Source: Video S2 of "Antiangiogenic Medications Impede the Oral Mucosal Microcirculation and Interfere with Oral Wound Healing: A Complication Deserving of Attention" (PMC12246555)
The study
The authors use a hand-held vital microscope on the floor-of-mouth mucosa of people undergoing surgery. They compare patients with medication-related osteonecrosis of the jaw, treated with antiresorptive medication (ARM) alone or with antiresorptive plus antiangiogenic medication (ARM+AGM), with healthy volunteers who have benign oral tumours (15 per group), and relate microcirculation to wound healing.

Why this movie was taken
It shows representative recordings from the three groups side by side, labelled Control (left), ARM (middle) and ARM+AGM (right). The probe touches the sublingual mucosa, at sites not affected by disease. Imaging is label-free sidestream dark-field: light of about 530 nm is absorbed by haemoglobin, so red blood cells appear dark on a greyish background. Mean arterial pressure was to be held at 95-105 mmHg using anaesthetic drugs. Original recordings lasted at least 4 s; the frame interval is not stated, and no clock or scale bar is visible in the frames shown.

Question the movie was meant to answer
Do the density of small vessels and the movement of blood through them differ between the three groups, and if so how?

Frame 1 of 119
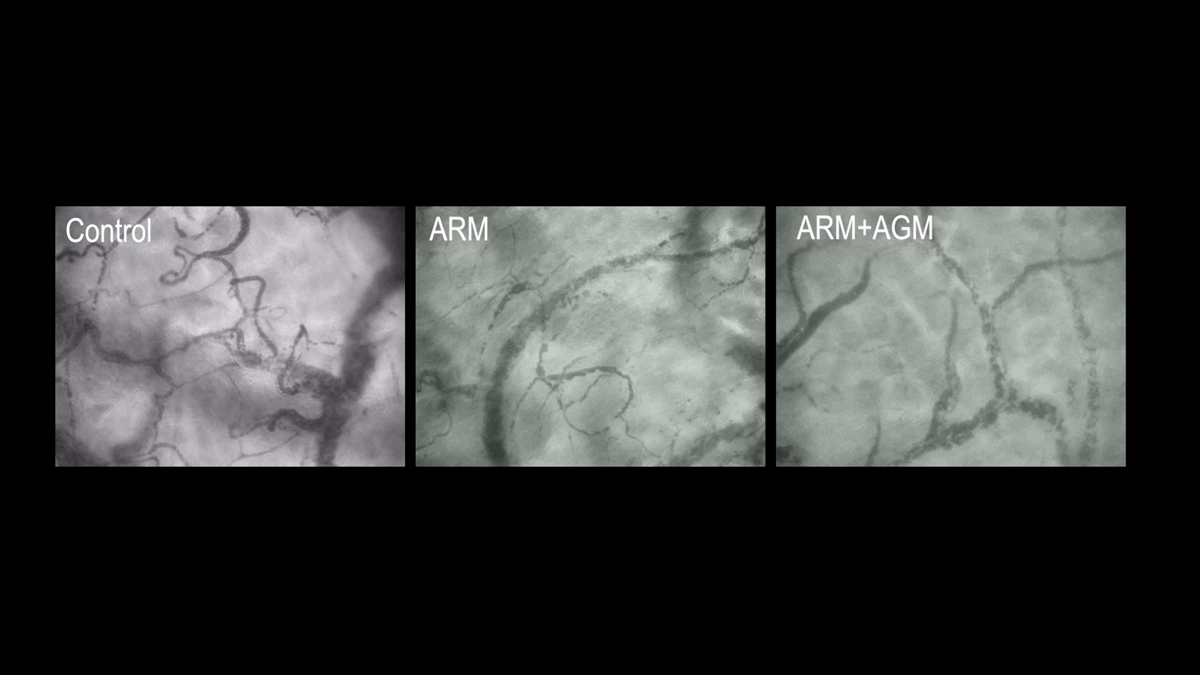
The sublingual mucosa is fed by arterioles that branch into capillaries barely wider than a red cell, where oxygen leaves haemoglobin for the tissue, before venules collect the blood. Haemoglobin absorption is the only contrast, so the red cells mark the vessels: walls and plasma are invisible, and a capillary without red cells disappears. Antiangiogenic drugs could thin this bed: in cancer patients they lowered resting capillary density within months (PMC7987651). Bisphosphonates, common antiresorptives, can also impair endothelial cells. The recordings test whether vessel density and red-cell movement differ at mucosa away from the jaw lesion.

In the control, coiled small vessels and fine branches lie around a broad, evenly filled vessel; a still frame cannot tell whether it collects or supplies blood. The ARM mucosa keeps a branching set of thin capillaries beside a large curved vessel, but several carry broken, beaded columns of cells. In the ARM+AGM mucosa, mostly wider vessels remain visible, some with clumpy contents, and the tissue between them holds only short, faint red-cell segments. That could mean capillary loss, capillaries without red cells, or vessels below focus. Granular columns hint at slow flow or red-cell aggregation, but one still frame cannot show speed, and each panel is one field from one person.

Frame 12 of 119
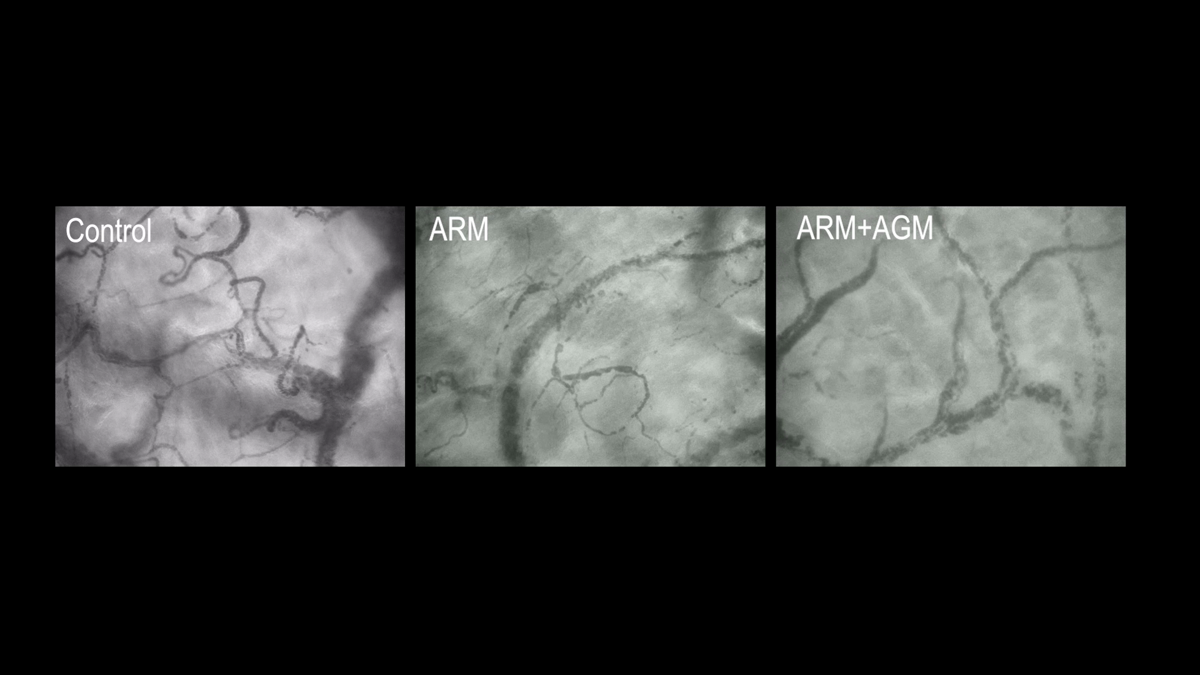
In the ARM mucosa, red cells in some capillaries are held almost still while blood in the neighbouring larger vessel moves. The separated cells in two beaded branches keep their spacing and their place relative to the nearby branch point throughout; the whole field drifts together, which is tissue sliding under the probe, not flow. Stalled cells deliver little fresh oxygen, possibly because driving pressure is low or a segment is blocked, though brief pauses also occur in healthy capillaries and the frame interval is unknown. In the large curved vessel, a pale, cell-poor gap opens in the dark column and is carried about half a vessel width toward the place where the capillary branch meets the vessel. It is probably a pocket of plasma-rich blood travelling with the stream. Beyond that crossing the vessel is narrower and its cells move faster, as the same flow in a narrower tube would.

In the ARM+AGM mucosa, recognisable clumps creep along inside vessels that keep their outlines, so blood is moving in loose aggregates.

In the control, cells stream through the upper coiled vessel. In the granular vessel beside the wide one, they drift away from the wide vessel and speed up where the lumen narrows. This vessel therefore carries blood off, at least here, rather than feeding the wide vessel.

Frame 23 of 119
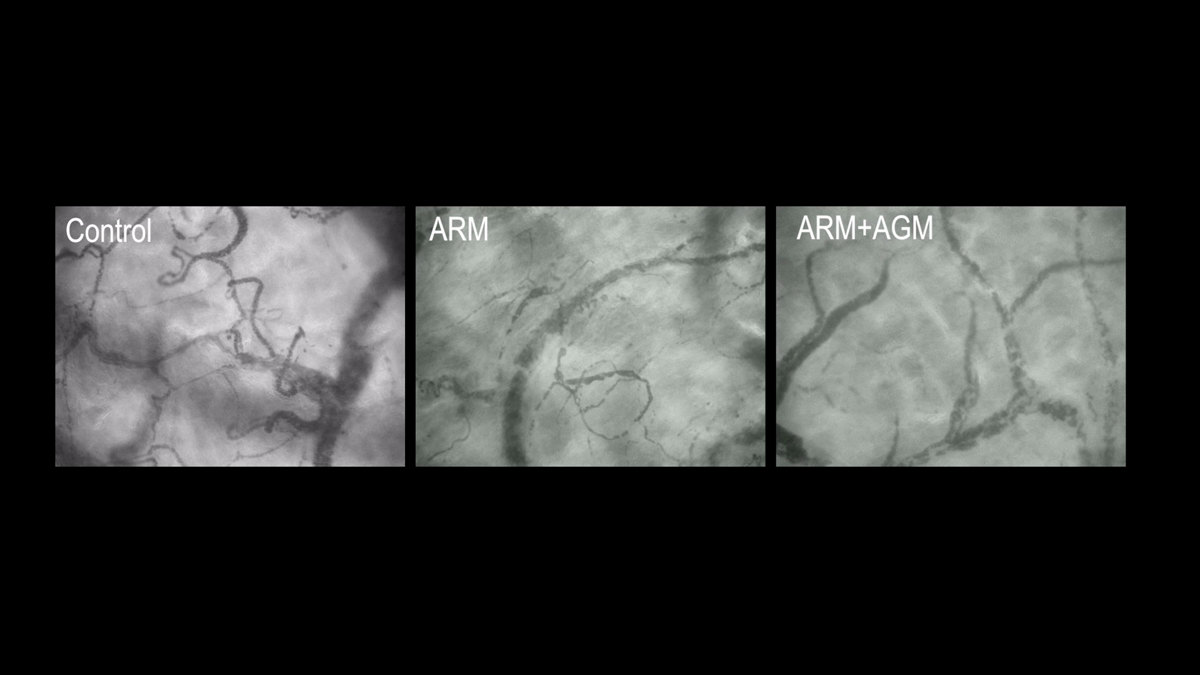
Blood in the ARM+AGM mucosa is creeping as a train of red-cell clumps, and neighbouring branches are moving unevenly. After the sideways and downward slide of the whole tissue is discounted, the clumps between the upper fork and the lower junction advance by somewhat less than a vessel width toward the lower junction. They keep their order and much of their shape, and a pale, cell-poor gap opens just below the fork behind them. Flow from joining branches into a shared trunk fits a venular network. In contrast, the dense aggregate in the side branch keeps nearly the same place relative to its junction, so it is almost stalled. Low shear probably lets red cells adhere to one another; red-cell aggregates form at low shear and come apart at high shear (PMC6842957). Aggregation would further resist flow, but the cause is not visible.

The beaded ARM capillaries remain patchily filled around the same loop, with no clear steady stream, while the gap in the large curved vessel travels on by about one vessel width toward the capillary crossing. In the control, cells in the granular vessel keep leaving the wide vessel, slowly at its mouth and faster beyond it.

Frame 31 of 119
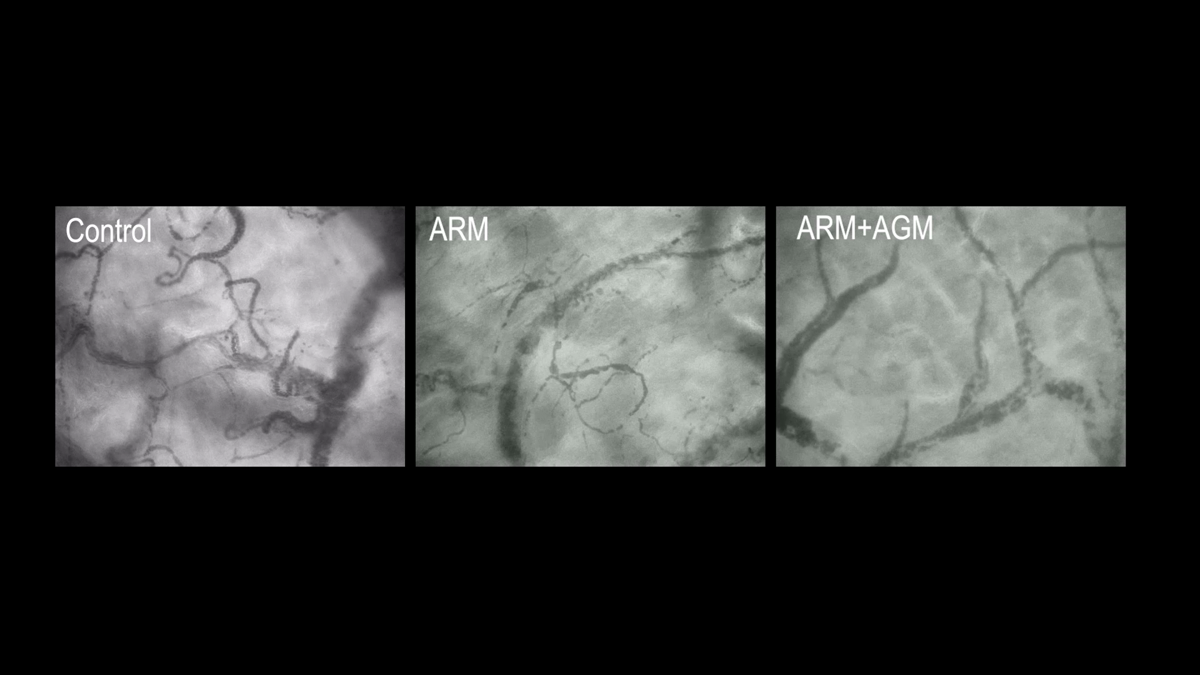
Blood in the ARM+AGM mucosa is still creeping, and its red-cell clumps survive long enough to be recognised one by one. Once the upward slide of the whole tissue is discounted, the train below the fork advances toward the lower junction by only a small part of a vessel width. Its order and the pale gap behind it persist. The dense aggregate in the side branch stays beside the junction, joined to it by only a thin strand of cells, so this branch adds little to the flow. In the shared trunk, the lumpy column becomes more even, probably as clumps pack together or loosen where streams merge. Such persistent clumps suggest shear too weak to break them up, though a blocked outlet or pressure from the probe could also slow the blood.

In the control, cells in the granular vessel continue away from the wide vessel, at a pace that differs along its length, while the upright limb leading into the coil still holds a dense column. In the ARM mucosa, the beaded capillary loop shows no clear stream, but the curved vessel's cell-poor gap keeps moving toward the capillary crossing.

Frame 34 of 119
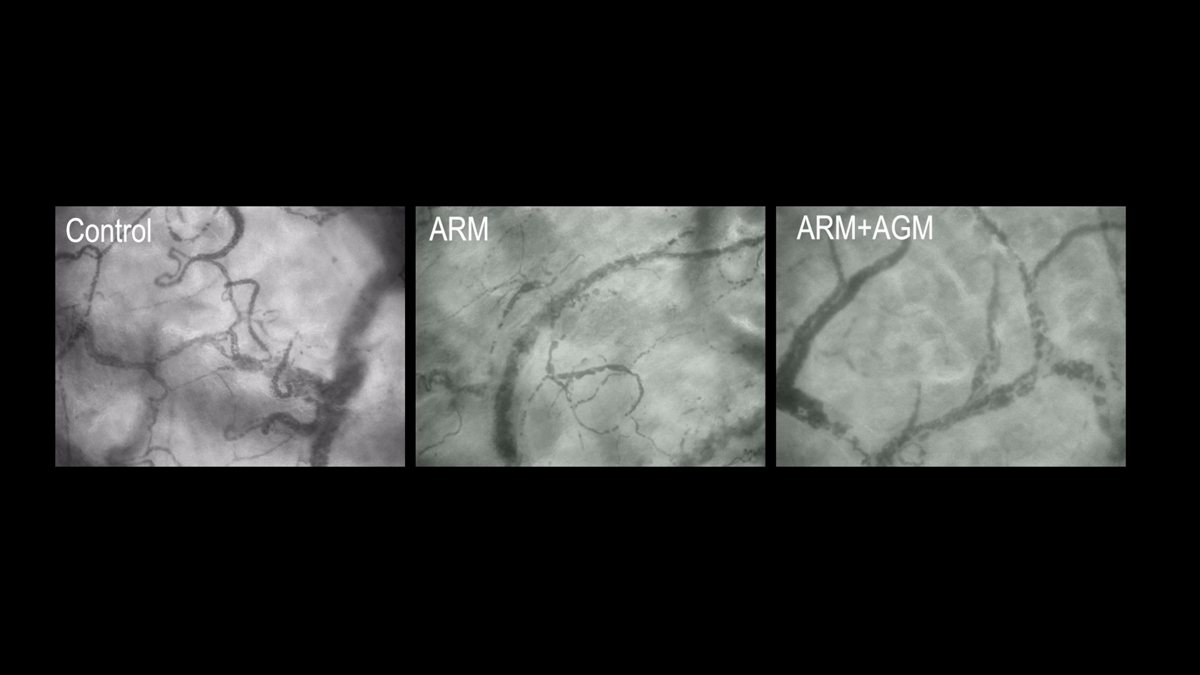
Blood in the ARM+AGM mucosa has nearly stopped in a second place: the dense red-cell aggregate beside the lower end of the wide vessel. Once the slide of the whole tissue is discounted, a small cell-free hole inside the aggregate and the loose clumps trailing from its far end keep their shape and spacing relative to the vessel junction. Flow fast enough to shear red cells apart would have broken up this pattern, so the cells are probably stuck together or held behind a blocked or weakly driven segment. By contrast, narrow pale slits in the adjoining wide vessel change slightly, suggesting some movement there, though focus also varies. If the two vessels connect, little blood is passing between them; they may instead cross at different depths.

In the control, the upright limb above the coil is emptying from its top: the dense column withdraws down the limb toward the coil, leaving scattered single cells behind it. The neighbouring limb stays filled and sharp, so this is a packed column moving on with cell-poor blood following, rather than a change of focus.

The ARM loop keeps its beaded pattern.

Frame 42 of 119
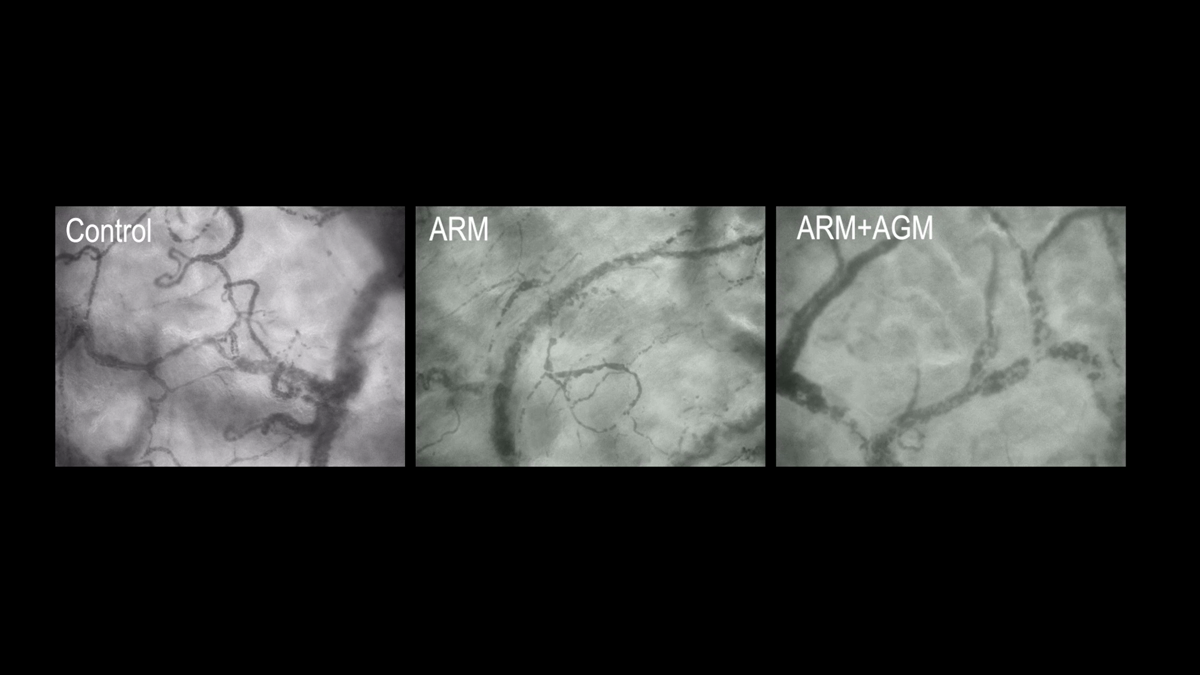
A packed column of red cells in the control mucosa is passing down the upright limb into the coil beside the wide vessel. Its tail moves steadily down toward the coil and leaves the limb with only scattered cells, so the blood arriving behind it carries few of them. Uneven haematocrit of this kind is common where small vessels branch. In the granular vessel that the coil overlies, cells move away from the wide vessel and accelerate as the lumen narrows, so the column there is renewed continually.

In the ARM+AGM mucosa, the aggregate below the wide vessel remains stalled. As the tissue slides upward, its cell-free hole and the clumps trailing from it keep their arrangement. The dense aggregate in the side branch, earlier parked, has begun to creep toward its junction, and a pale gap opens at the head of the shared trunk as the clumps there move on. Red-cell supply to the trunk is therefore intermittent.

The ARM capillary loop is still patchily filled, although cells in its outer limb begin to move. In the large curved vessel the cell-poor gap is fainter and nearer the capillary crossing, as expected of plasma-rich blood carried along, not of lasting obstruction.

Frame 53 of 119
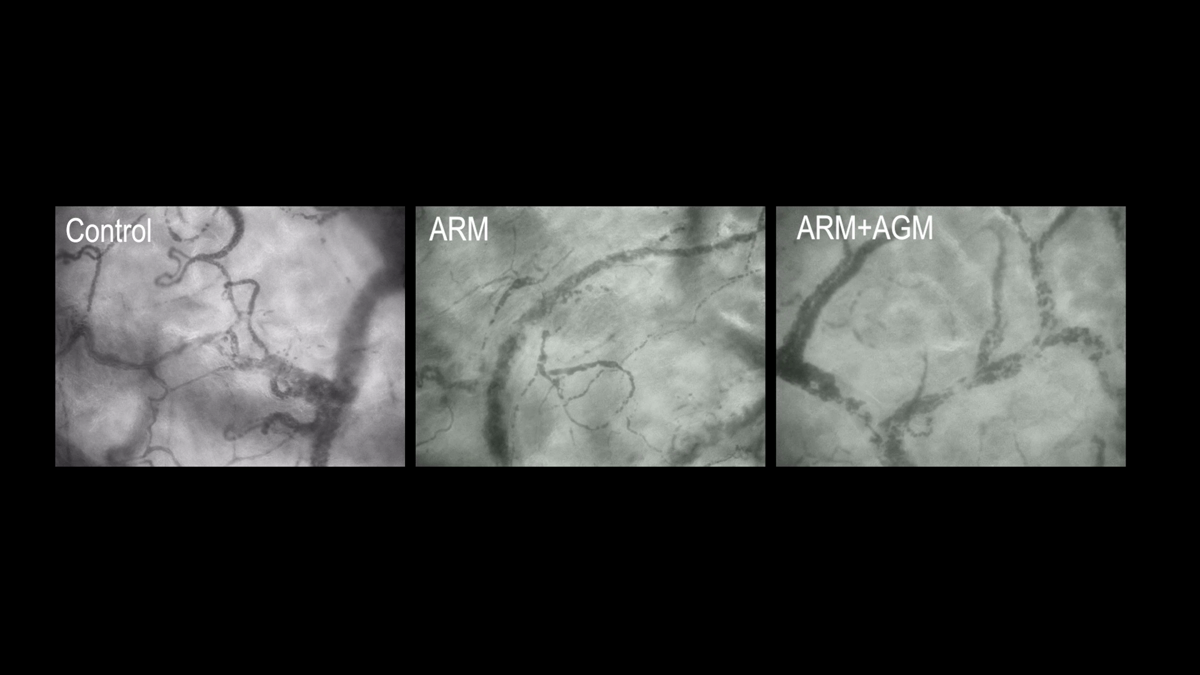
In the ARM+AGM mucosa, stalled and moving blood now lie almost side by side. The aggregate below the wide vessel keeps its cell-free hole and its string of trailing clumps throughout, so no effective flow is shearing it. Just beyond the string, blood in the shared trunk moves: its clumps travel downstream and the pale gap at the head of the trunk widens. The dense aggregate in the side branch has crept up to that trunk's upper junction, keeping its lumps in order. Low driving pressure over the whole field would not by itself explain such a sharp contrast, so local blockage or uneven resistance probably contributes.

In the ARM mucosa, the cell-poor gap in the large curved vessel has come close to the capillary crossing, having moved by about one vessel width in this interval, so it is passing blood and not overlying tissue. The column of cells in the short capillary below the crossing, still until recently, begins to creep toward the curved vessel, while most of the loop stays beaded.

In the control, the upright limb is nearly empty and the last dense cells are moving through the coil. Cells in the granular vessel continue away from the wide vessel.

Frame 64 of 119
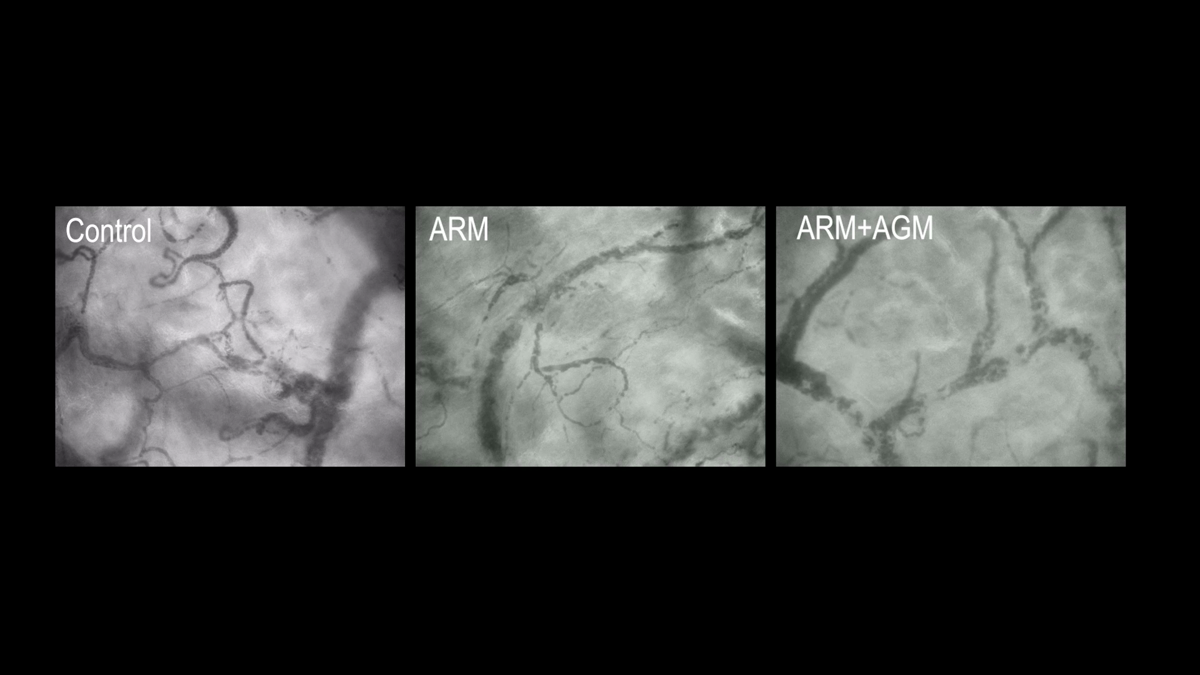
Blood in the ARM mucosa is moving at different rates in vessels that lie side by side. The short segments below the branch point and the isolated beads beside the large vessel keep their order and spacing as the tissue shifts, so these capillaries carry little or no flow. The capillary between the branch point and the large vessel is different: its column creeps toward the vessel, and cells in the outer limb of the loop also advance. In the large vessel, the pale stretch moves on toward the crossing, with the dark column following behind it as a blunt end. That fits a passing cell-poor segment better than overlying tissue or a dip out of focus.

In the ARM+AGM mucosa, the pale gap near the head of the shared trunk travels downstream, while clumps from the side branch begin to cross the junction behind it. The trunk therefore receives its cells in batches, from different branches in turn. The aggregate below the wide vessel looks a little looser, with its hole less distinct, but the hole and trailing clumps keep their arrangement, so focus is the likelier reason.

In the control, dense cells leave the coil, which is left nearly empty, and crowd for a time in the mouth of the granular vessel beside the wide one.

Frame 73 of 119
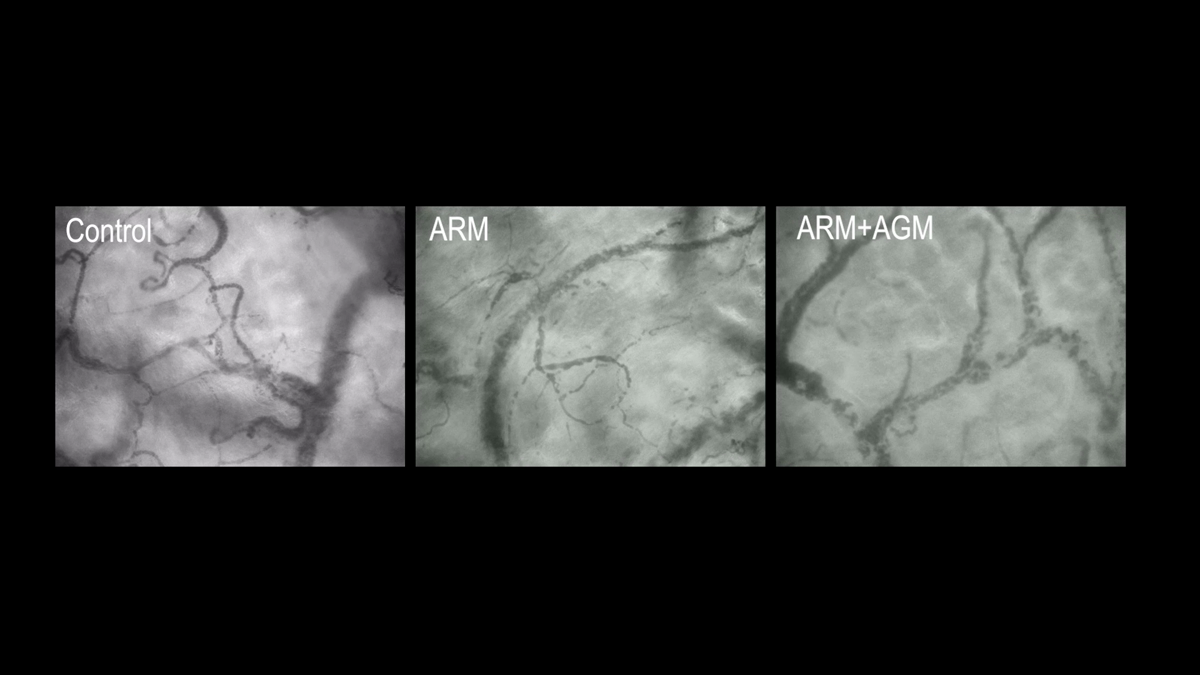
The crowded mouth of the control's granular vessel has dispersed, and its cells move away from the wide vessel. The dense, lumpy cells keep a recognisable shape while they are slow, then stretch and break up as they enter the narrower, faster part, leaving the mouth streaked lengthwise. That is what shear does to loose aggregates. Control blood can therefore clump briefly too; what differs from the ARM+AGM field is that the clumps soon disperse.

In the ARM mucosa, the pale stretch of the large curved vessel has been carried to the capillary crossing, and the granular column following it now fills the vessel. The refilling is thus arrival of the next cell-rich blood. In the capillary below the crossing, the column of cells continues to creep toward the large vessel, faster than before, and cells in the loop's outer limb also move faster. The beaded side segments stay where they are, so recovery of flow is confined to one route.

In the ARM+AGM mucosa, clumps from the side branch now reach into the head of the shared trunk and bridge its gap, while discrete clumps persist upstream, consistent with slow, intermittent drainage. The aggregate below the wide vessel has not dispersed.

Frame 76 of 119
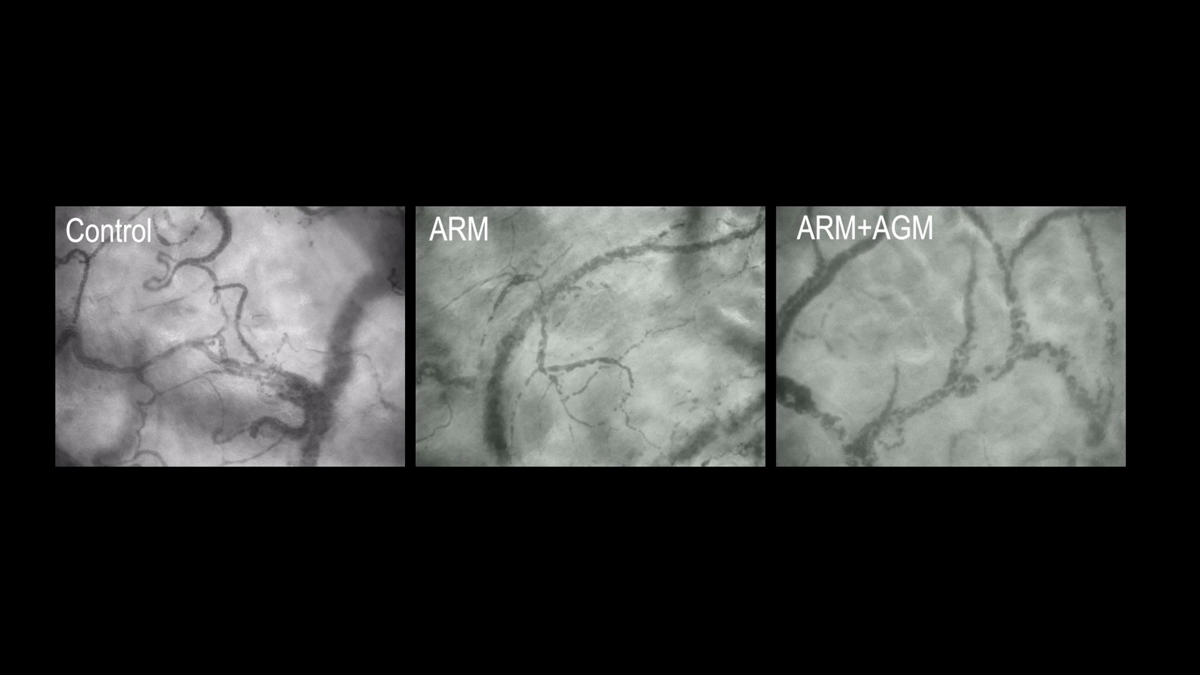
The dense red-cell aggregate below the wide vessel in the ARM+AGM mucosa is still held in place. Its cell-free hole and the hooked clumps trailing from it slide with the whole tissue but keep their spacing relative to the nearby junction. The hole is again crisp, so the looser look noted at frame 64 was more likely a focus effect than dispersal. A pattern recognisable since frame 34 means shear here stays too weak to pull the cells apart, whether they adhere to one another or sit behind a resistance.

The fine looped branch beside the junction also keeps its shape, while the junction itself shows pale slits among its cells, which fits a small local rearrangement, though focus could contribute.

The large curved vessel of the ARM mucosa stays refilled and its capillary loop stays beaded. The control tributary mouth stays streaked and granular, with no new clump forming. This short interval adds nothing firm about flow speed there.

